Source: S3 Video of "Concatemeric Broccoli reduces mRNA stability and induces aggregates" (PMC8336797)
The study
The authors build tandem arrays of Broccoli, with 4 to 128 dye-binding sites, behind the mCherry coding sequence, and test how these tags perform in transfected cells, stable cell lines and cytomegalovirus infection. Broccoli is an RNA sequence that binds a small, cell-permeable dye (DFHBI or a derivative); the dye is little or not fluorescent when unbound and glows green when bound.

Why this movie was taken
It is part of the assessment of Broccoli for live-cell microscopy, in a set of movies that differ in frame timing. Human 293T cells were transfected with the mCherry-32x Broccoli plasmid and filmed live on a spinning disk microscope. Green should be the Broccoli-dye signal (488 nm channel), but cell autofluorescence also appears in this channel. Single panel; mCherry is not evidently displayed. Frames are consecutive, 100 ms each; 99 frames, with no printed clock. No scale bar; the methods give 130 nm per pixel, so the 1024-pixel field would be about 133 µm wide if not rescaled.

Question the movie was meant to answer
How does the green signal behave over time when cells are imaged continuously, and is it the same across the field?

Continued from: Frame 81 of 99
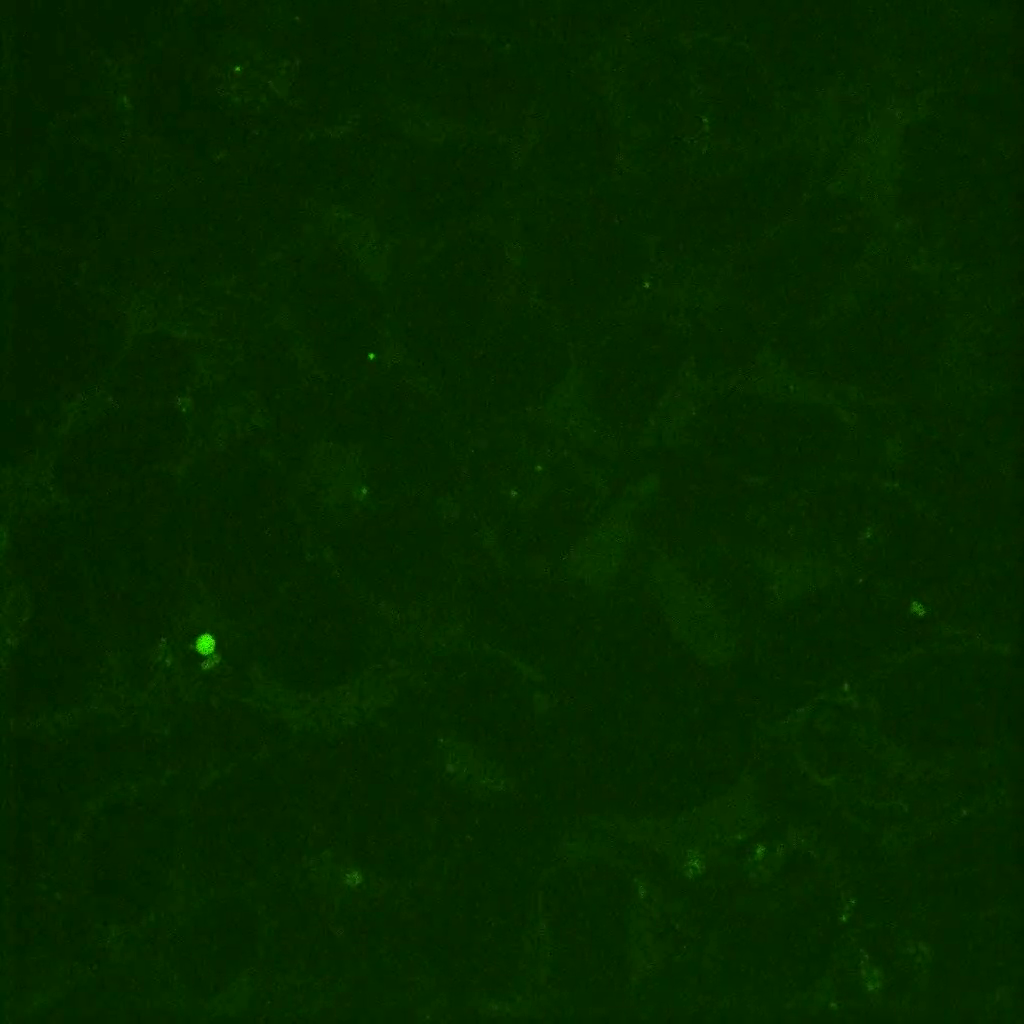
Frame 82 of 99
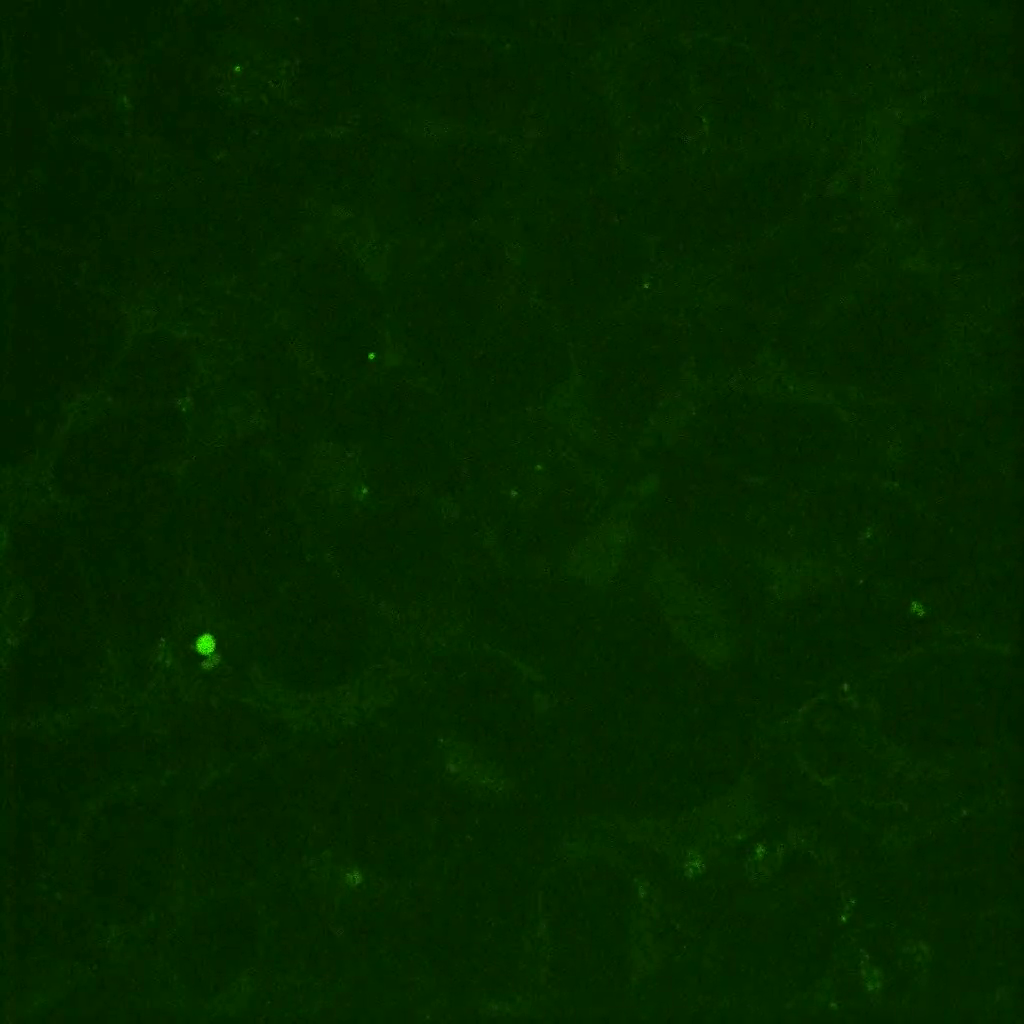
The cells show no clear biological change over this 100 ms step, about 8.1 s into continuous exposure. The central cell's fast-fading puncta stay near background, so if they carry Broccoli, dye rebinding is still undetectable under this light, though one more exposure adds little to the preceding 6 s.

The two softer puncta over the presumed nucleus, the isolated spot outside the cell and the granule clusters toward the lower right all keep their places, as expected of the slower-bleaching, probably autofluorescent population. The small granule in the cell above and to the right also remains, so its fainter look in the last interval was not the start of its disappearance.

The diffuse cytoplasm looks fainter and smoother in several unrelated cells at once, most obviously in those to the upper right. Such an abrupt, shared change after seconds of steady signal points to compression rather than dispersed tagged mRNA losing dye.

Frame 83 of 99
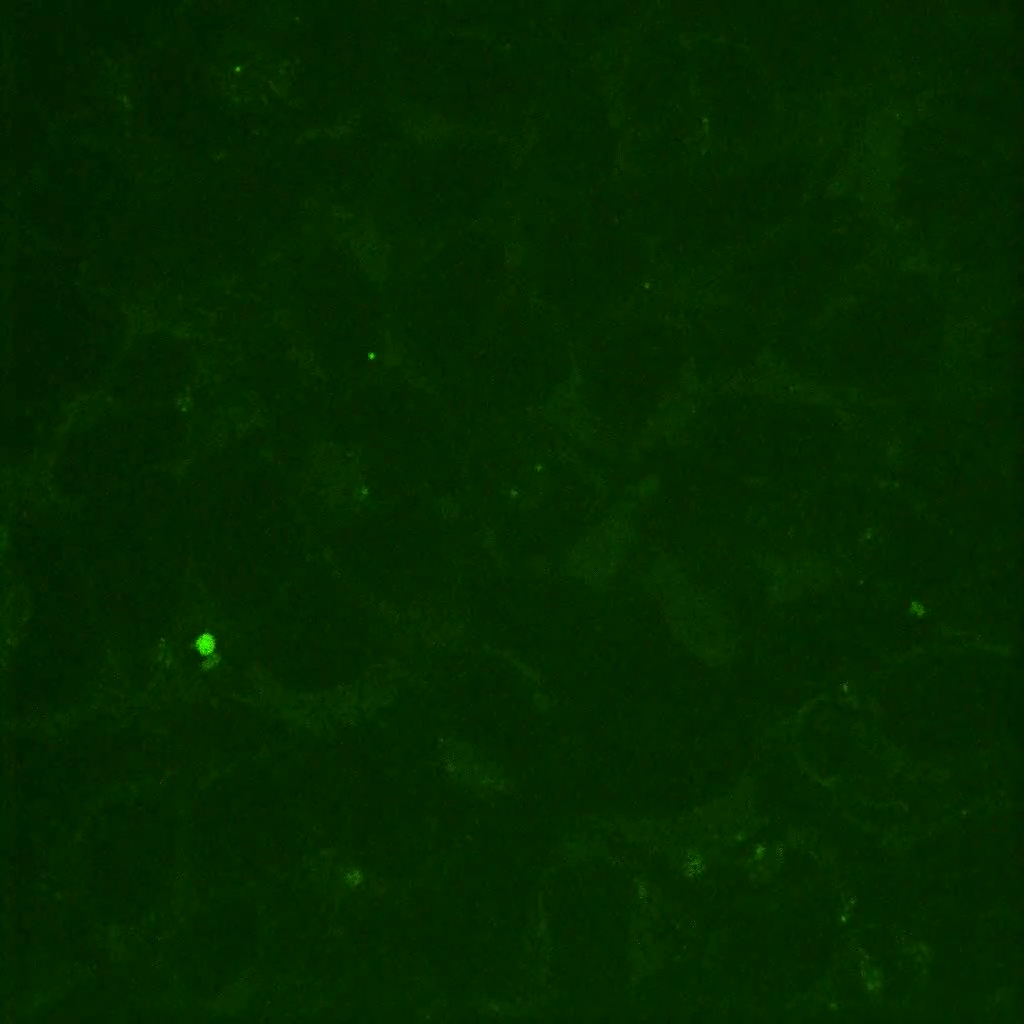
The cells show no clear biological change over this 100 ms step, about 8.2 s into continuous exposure. The central cell's fast-fading puncta stay near background, so if they carry Broccoli, there is still no detectable sign of fresh dye relighting them.

The two softer puncta over the presumed nucleus, the isolated spot and the larger granule clusters keep their places, as expected of the slower-bleaching, probably autofluorescent population. Several small granules in unrelated cells look a little weaker or softer together, including the one above and to the right and the faint spot below the central cell. One shared step like this is within the exposure-to-exposure flicker, so it doesn't establish bleaching.

The diffuse cytoplasm regains some of its patchy outlines in several cells, which supports reading its fainter look in the last exposure as compression. Dispersed tagged mRNA losing dye would be unlikely to reverse across many cells at once under unbroken light.

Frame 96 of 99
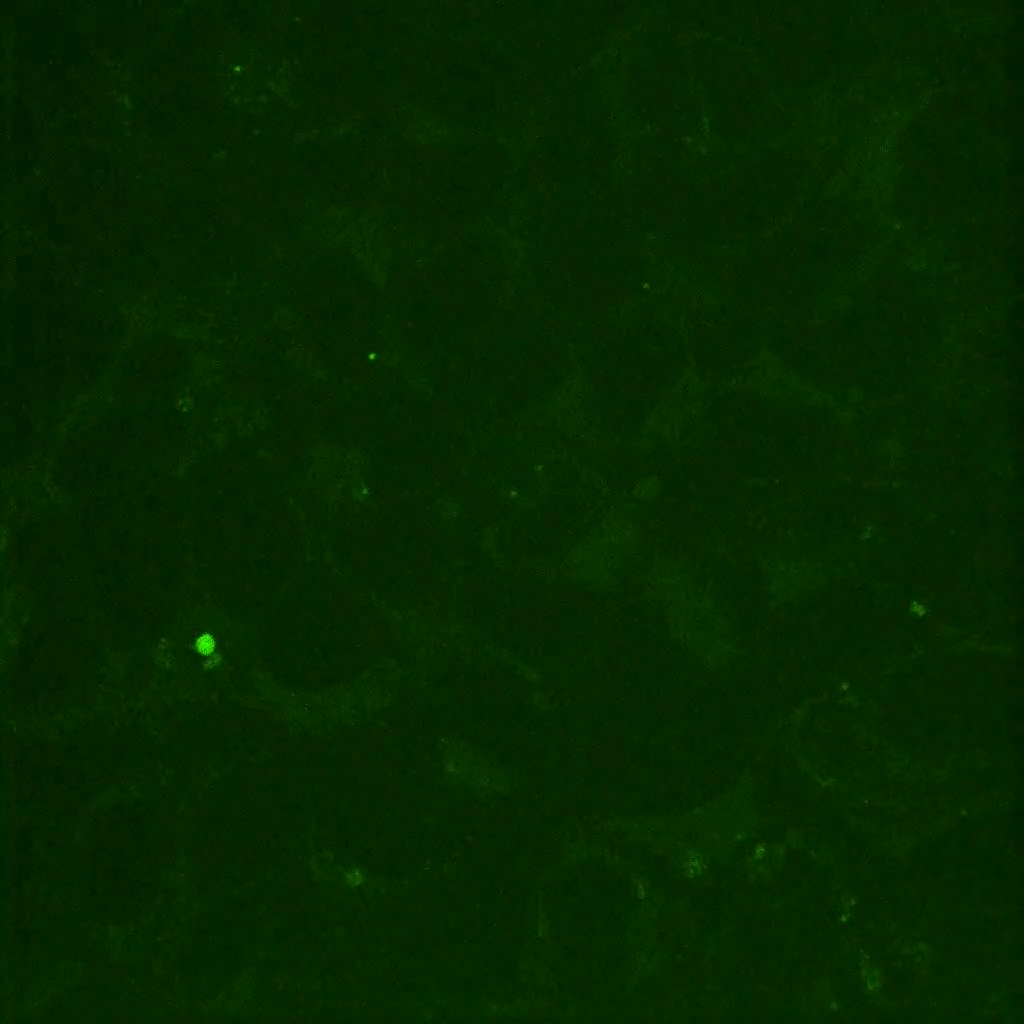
The cells stay near the steady state reached earlier, now about 9.5 s into continuous exposure. The central cell's fast-fading puncta remain near background, having gone dark in under 2 s and stayed dark for over 7 s. If they carry Broccoli, usable dye isn't returning to detectable levels under this light, but the mRNA could still be intact, and bleached vesicles would look the same.

The upper of the two softer puncta over the presumed nucleus ends fainter, while the lower one holds. The isolated spot and the small bright spot in the upper cells may also be slightly weaker, but these losses are little larger than the exposure-to-exposure flicker, so they only hint at slow bleaching. The larger granule clusters toward the lower right persist in place, again as expected of mainly autofluorescent material. The diffuse cytoplasm varies in outline without sustained decline, so dispersed tagged mRNA still isn't needed to explain it.

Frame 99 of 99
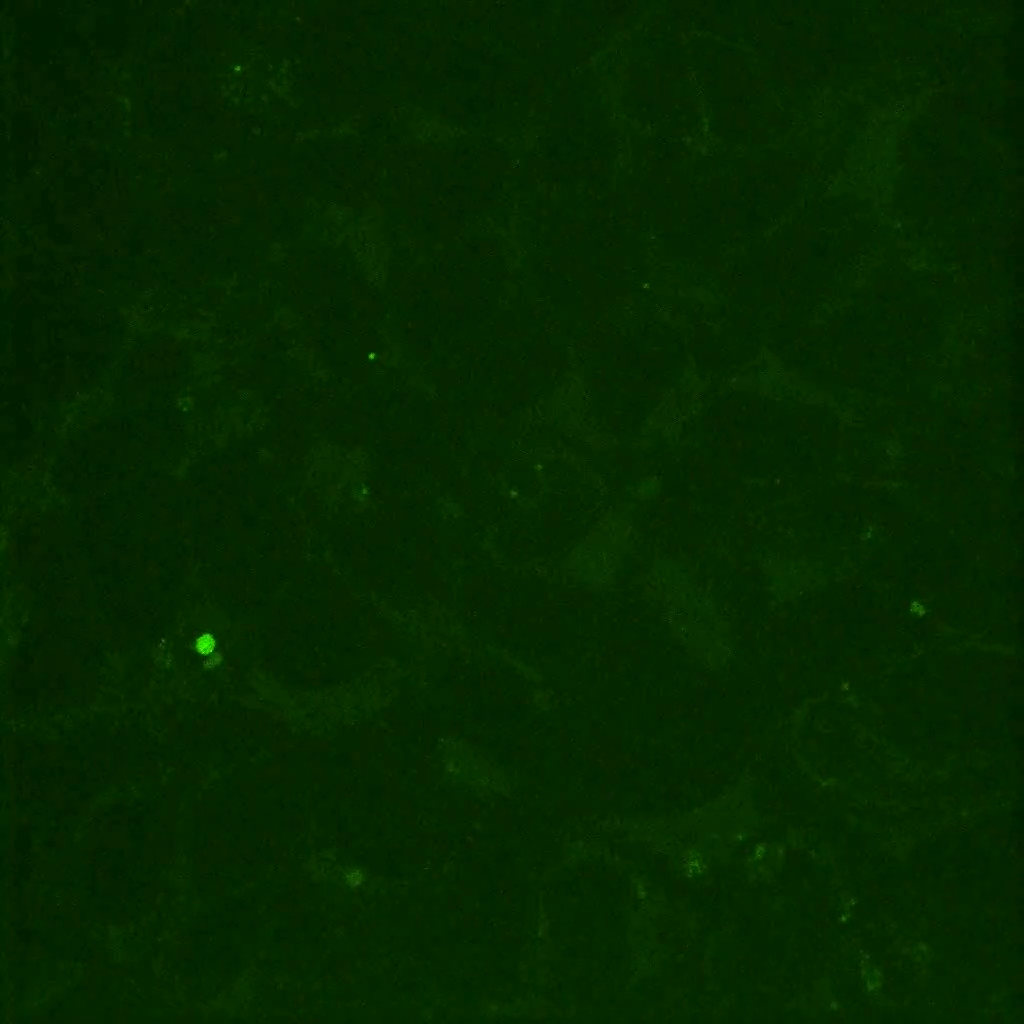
The cells show no clear biological change over this last 0.3 s, ending about 9.8 s into continuous exposure. The central cell's fast-fading puncta stay near background to the end, so if they carry Broccoli, dye rebinding never restores detectable signal under this light.

Both softer puncta over the presumed nucleus remain in place, and the upper one doesn't fade clearly further. The isolated spot and the granule clusters toward the lower right also persist.

Across the movie, the signal is therefore not uniform: the central cell's puncta, and a few scattered spots in other cells, go dark in under 2 s, while the soft pair and the isolated spot still keep just over half of their signal after nearly 10 s. That fits light-driven dye loss from Broccoli alongside more photostable autofluorescence. In the companion movie of what appears to be the same cell, 7 s pauses between exposures kept puncta lit through more total light than darkens them here, so a renewable fluorophore, as dye exchange on Broccoli would supply, is likelier than a fixed one that bleaches. Without an mCherry readout or untransfected cells, the fast puncta still can't be assigned to mRNA with certainty, and their darkness doesn't show RNA loss.

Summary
Transfected 293T cells should transcribe mCherry mRNA carrying 32 Broccoli sites, which make bound dye fluoresce. In other work on a related aptamer, light isomerises this dye and lets it escape reversibly (PMC8016939), so lasting signal depends on fresh dye rebinding.

At 0 s, one central cell holds about thirty puncta, mostly clustered around its presumed nucleus. They fade in place with a time constant of about 0.4 s: under a third of the signal remains at 0.5 s, a tenth at 1.2 s, and they lie near background by 1.7 s. None convincingly relights before the end at 9.8 s. A few scattered spots in other cells fade as fast. This fits Broccoli-bound dye going dark without detectable replacement. The mRNA may remain intact but unlit.

Two puncta over the same nucleus, an isolated spot and granule clusters in other cells persist to 9.8 s, mostly keeping about half or more of their signal, with swings from focus and compression. These are probably mostly autofluorescent. The diffuse cytoplasm hardly loses contrast. In a companion continuous movie, brightly labelled cells lost most of their diffuse signal within about 2 s, so the cytoplasm here is probably mainly background.

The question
The signal is not uniform under continuous imaging. Frames 1, 6, 13 and 18 show the central cell's perinuclear puncta fading within 2 s. Frames 20, 43, 81 and 99 show them still dark while other emitters persist, including two in the same cell. A small spot in a neighbouring cell brightens, then dims as it shifts, and stays visible to the end, so focus explains it better than bleaching.

The movie answers the behaviour question clearly. It answers only partly what the populations are. A companion movie of what appears to be this same cell, shortly before, helps: with one exposure every 7 s, a similar number of puncta stayed lit through more than 4 s of accumulated light, against under 2 s here. Fast-fading, replaceable Broccoli dye and slower autofluorescence are therefore the likeliest pair, but no dye-free, untransfected or mCherry control appears, and nobody paused the light after the puncta went dark.

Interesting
1. The fast puncta stay almost still while they fade, yet their pattern largely rearranges between exposures 7 s apart in the companion movie. They could be mRNA in granules or loosely held at the endoplasmic reticulum, or dye-loaded lysosomes. I have low confidence in any one. Single-molecule FISH with ER, granule and lysosome markers would separate these, as would puromycin, which releases mRNA from ribosomes.

2. Two softer puncta over the presumed nucleus outlast their neighbours. Their persistence is clear; their identity isn't. Autofluorescent granules above the nucleus are likeliest, but plasmid transcription sites resupplied with new RNA are conceivable. A nuclear stain with z-sections, plasmid DNA FISH and a transcription inhibitor would test this.

3. The fast puncta show no relighting for about 8 s of unbroken light, although 7 s of darkness between exposures sustains such puncta. If they carry Broccoli, either each newly bound dye is quickly switched off or usable dye is locally depleted. I am confident of the darkness, not its cause. Dark pauses of different lengths after fading, varied light dose and added dye would distinguish these, with FISH afterwards to test whether RNA remains.

